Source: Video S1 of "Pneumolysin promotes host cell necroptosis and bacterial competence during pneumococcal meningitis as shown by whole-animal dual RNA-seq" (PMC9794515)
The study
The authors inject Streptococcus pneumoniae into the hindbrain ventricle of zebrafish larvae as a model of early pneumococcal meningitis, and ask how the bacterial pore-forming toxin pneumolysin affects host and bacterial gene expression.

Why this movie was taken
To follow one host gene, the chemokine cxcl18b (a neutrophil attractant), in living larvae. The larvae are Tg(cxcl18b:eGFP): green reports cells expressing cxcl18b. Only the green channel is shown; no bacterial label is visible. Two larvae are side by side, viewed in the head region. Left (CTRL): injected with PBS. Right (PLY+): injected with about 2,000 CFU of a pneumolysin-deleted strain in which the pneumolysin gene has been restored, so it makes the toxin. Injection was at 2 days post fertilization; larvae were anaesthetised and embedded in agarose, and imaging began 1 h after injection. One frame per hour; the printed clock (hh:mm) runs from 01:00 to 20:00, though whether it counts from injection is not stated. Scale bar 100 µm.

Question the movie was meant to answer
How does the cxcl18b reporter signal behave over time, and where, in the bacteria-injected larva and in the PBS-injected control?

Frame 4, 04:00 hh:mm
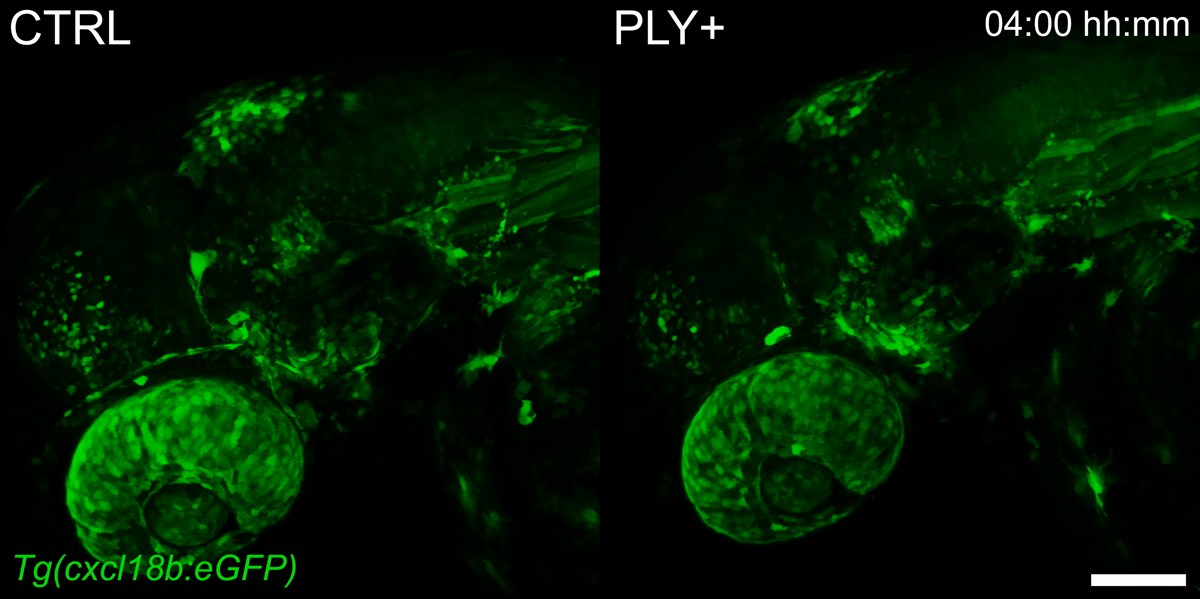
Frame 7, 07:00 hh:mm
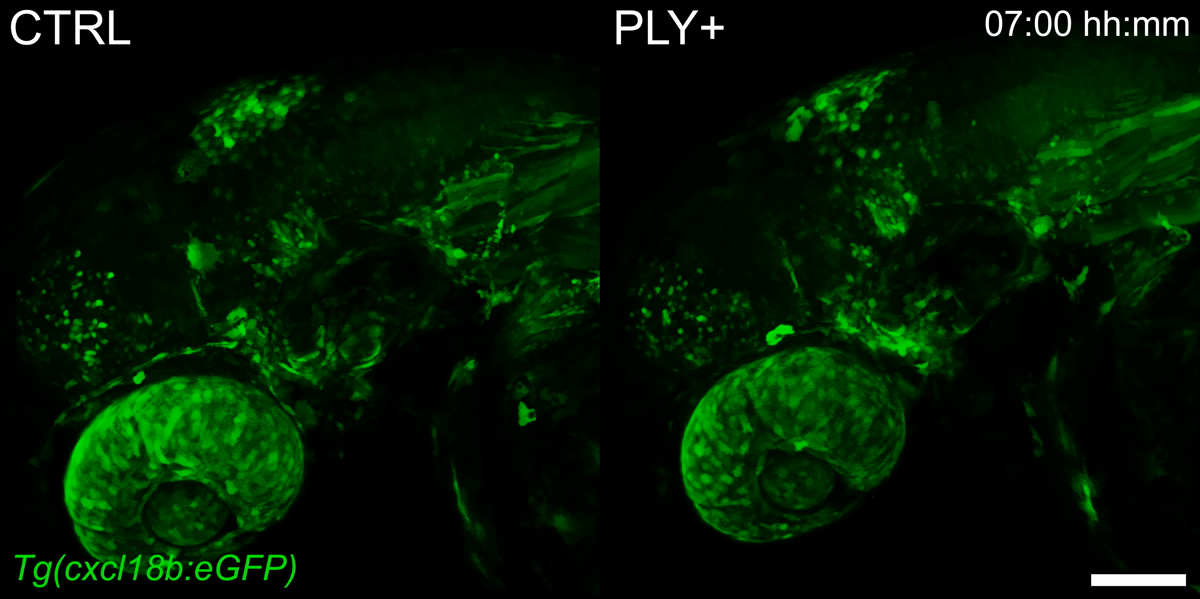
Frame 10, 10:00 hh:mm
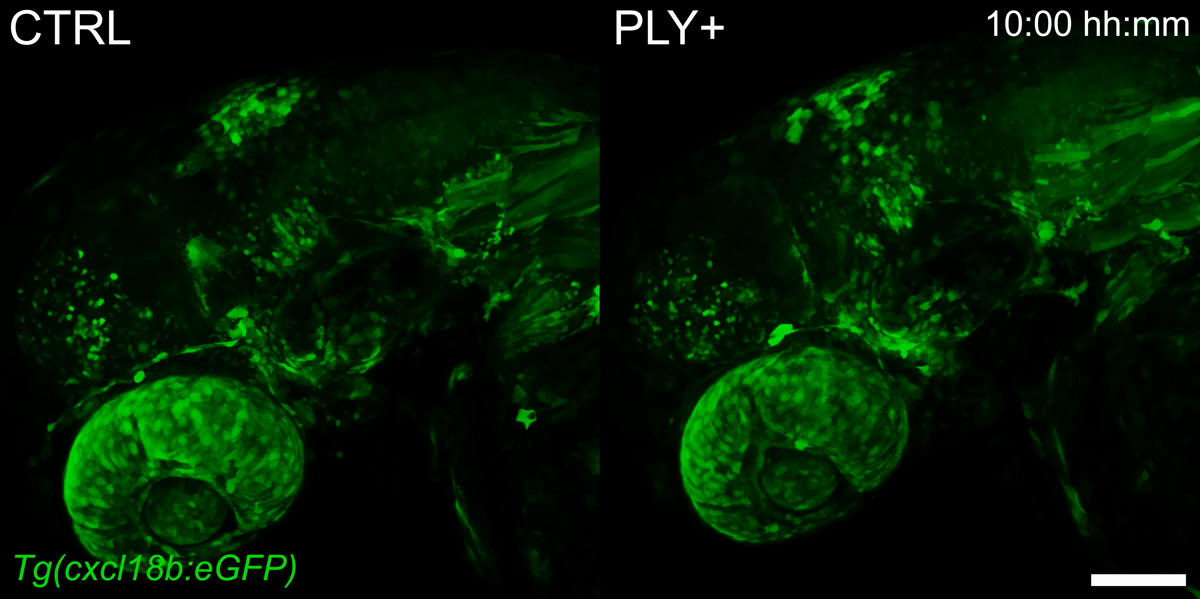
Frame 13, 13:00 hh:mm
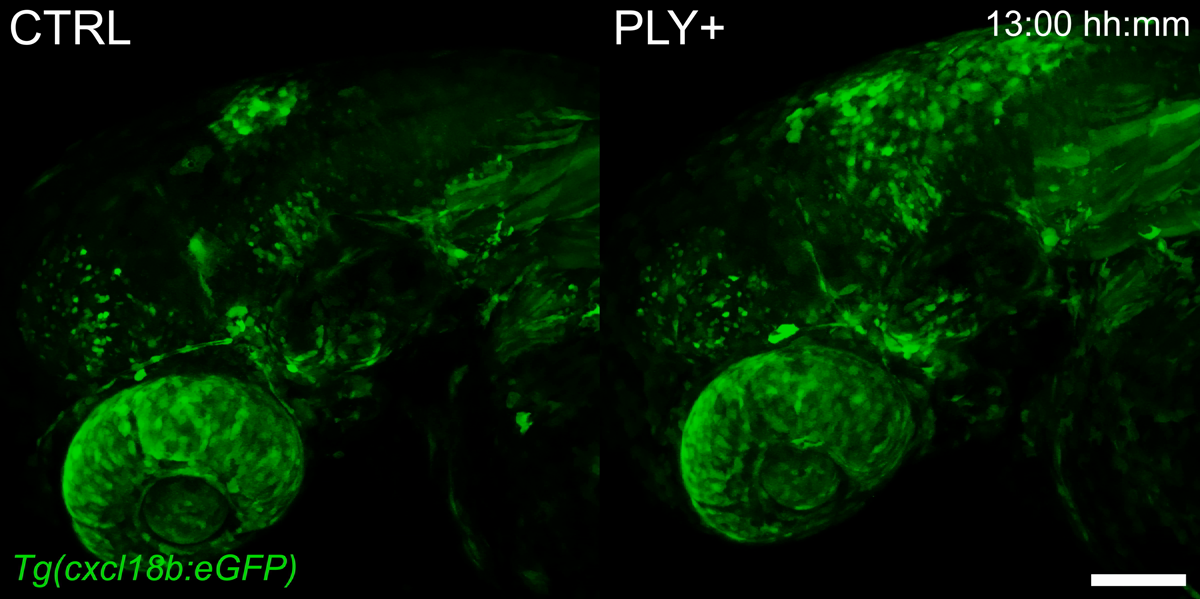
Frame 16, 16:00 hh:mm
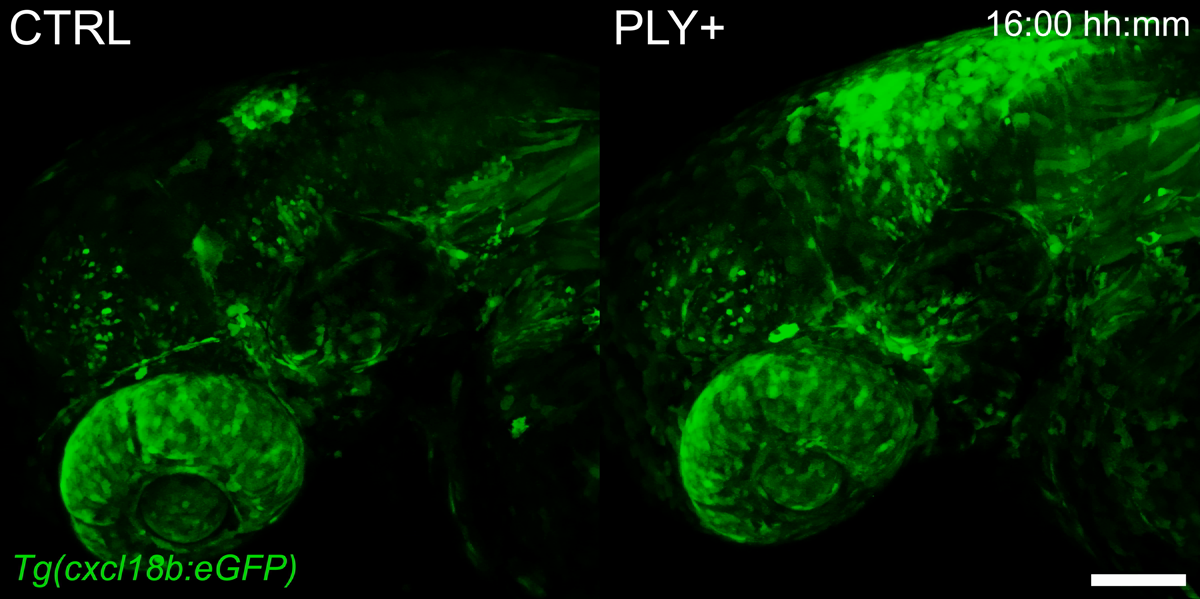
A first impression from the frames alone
The hindbrain response is built in two steps: slow cell-by-cell recruitment beside the ear, then a near-simultaneous switch-on of the dorsal field. Frames show rounded cells between the dorsal cluster and the ear brightening one by one from about 04:00 to 10:00. Between 11:00 and 13:00 a long dorsal strip, which had only faint signal, then fills with labelled cells almost together, and no labelled stream crosses from the older cluster. A simple outward front would be graded with distance. A near-synchronous step suggests a threshold: bacterial density or toxin in the shared ventricular fluid, or a relayed cytokine. Two tissue layers with different sensitivity or access would also fit. The cause is inference. GFP maturation delays the visible onset relative to transcription.

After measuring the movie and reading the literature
Hindbrain alarm cells light up almost together
In one fish larva with bacterial meningitis, cells beside the ear began reporting an alarm gene one at a time over many hours, whereas 19 of 20 measured cells in a strip over the hindbrain began reporting it within the same two hours; the cause is untested.

What is untested comes first: this is one infected larva beside one PBS larva, imaged hourly, without labelled bacteria or depth. No other movie exists, so neither repetition nor mechanism could be tested.

What is seen is a difference in how two groups of cells turn on the chemokine reporter. Over the back of the hindbrain, the field is dark until clock 10 and then rises steadily from 12 to 144 by clock 15. Nineteen of 20 cells there pass a fixed level between clock 10 and 12, and 19 of 20 also do so by the fairer criterion of a quarter of their own rise. Beside the ear only 6 of 28 cells fall in that window; their spread is 2.2 h against 0.9 h. The contrast held in all six combinations of detection frame and criterion. The dorsal cells brighten where they stand, and the PBS larva shows nothing comparable.

The two steps are not cleanly separated: some lateral cells also turn on at 10-12, and the claim of 'no gradient' must be softened. Most measures show no delay with distance from the older cluster, one shows a slight reverse order, and one still allows up to 1.8 h per 100 px.

An imaging cause is unlikely (about 7%) but has a foothold. The control dims by 2-5% at 10-11, and the paper's averaged curves kink then in all groups. That cannot produce a rise lasting more than five frames in rim and en-face cells together.

The first reader confined the second step to the dorsal tissue. Spots over the heart and yolk also increase from 30 at frame 10 to 89 at frame 15 while the control has no trend. This hints at a wider signal, but remote onsets are spread over frames 9-15, regional fits disagree and the snout count does not step. I therefore do not claim a body-wide switch.

The best account is a distributed stimulus reaching many dorsal cells at nearly the same time. Fast bacterial spread through the subarachnoid space, known in this model, is a serious rival, and two layers with different access could contribute. A threshold is not demonstrated.

The paper shows this movie and a head-total curve averaged over ten larvae; it describes neither step, and its mean curve gives no sign that other larvae share the 11 h timing. New, if it repeats, is the cell-level contrast in timing. The deciding test is 5-10 min imaging with labelled bacteria and depth in several larvae, with the toxin-deleted strain alongside.

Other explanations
1. Fast bacterial spread over the hindbrain with local responses (about 0.3). For: spread through the subarachnoid space is published; the distance slope interval still allows a delay up to 1.8 h per 100 px in one setting. Against: most settings show no delay or a slightly reversed one.
2. Two tissue layers with different sensitivity or access (about 0.4; compatible with the others). For: lateral cells rounded, dorsal cells polygonal. Against: depth unknown.
3. Focus, stage or z-range change (about 0.07). For: control dips 2-5% at 10->11; Fig. 4D has a small kink at 10-11 h in all groups. Against: rise lasts more than five frames; rim cells (9, 20, 40, 68) and en-face cells (12, 34, 70, 107) rise together in frames 10-13; sharpness shows no single step (visible regions).
4. Immigration of labelled cells (about 0.03). Against: zero-shift persistence. Cells arriving dark and then lighting up are not excluded.
5. Threshold or GFP-maturation effect (about 0.08). Against: relative criteria and fixed level give the same contrast between zones. Maturation delays the true onset.

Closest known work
Nearest opened: PMC9794515 (source): same movie, total rise only.
PMC4992281 (opened): same infection; bacteria spread through the subarachnoid space, outlining the ventricle; no host-gene reporter.
PMC11288455 (passages opened): cxcl18b mRNA up at 6 h after hindbrain Vibrio; whole larvae.
PMC3764224 (passages opened): infected cells appear in one principal wave, median about 14 h, in a viral infection; not a chemokine.
Left as new: the cell-level contrast between spread-out lateral and near-synchronous dorsal onset, in one larva. Torraca et al. (reference 65, the reporter line) was not found in the open search and not read; its patterns are unchecked.

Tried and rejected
Raw traces replaced by warped ones because of drift. Seam at x about 1033: no sudden change at 11 in column steps. Remote onset by tracked maxima is unreliable: 14 of 28 control spots scored as rising. Remote hinges inconsistent; one heart window is falling before its turn, so its 10.5 hinge partly marks the end of fading. Coincidence of step 2 with a body-wide switch: narrowed, since the snout does not step and remote onsets are spread. Same relative criterion applied to both zones: contrast in spread survived in six of six settings; absence of any distance effect did not fully survive (rho -0.47, p 0.02 in one setting, later nearer the cluster; interval up to +1.83 h per 100 px in another).

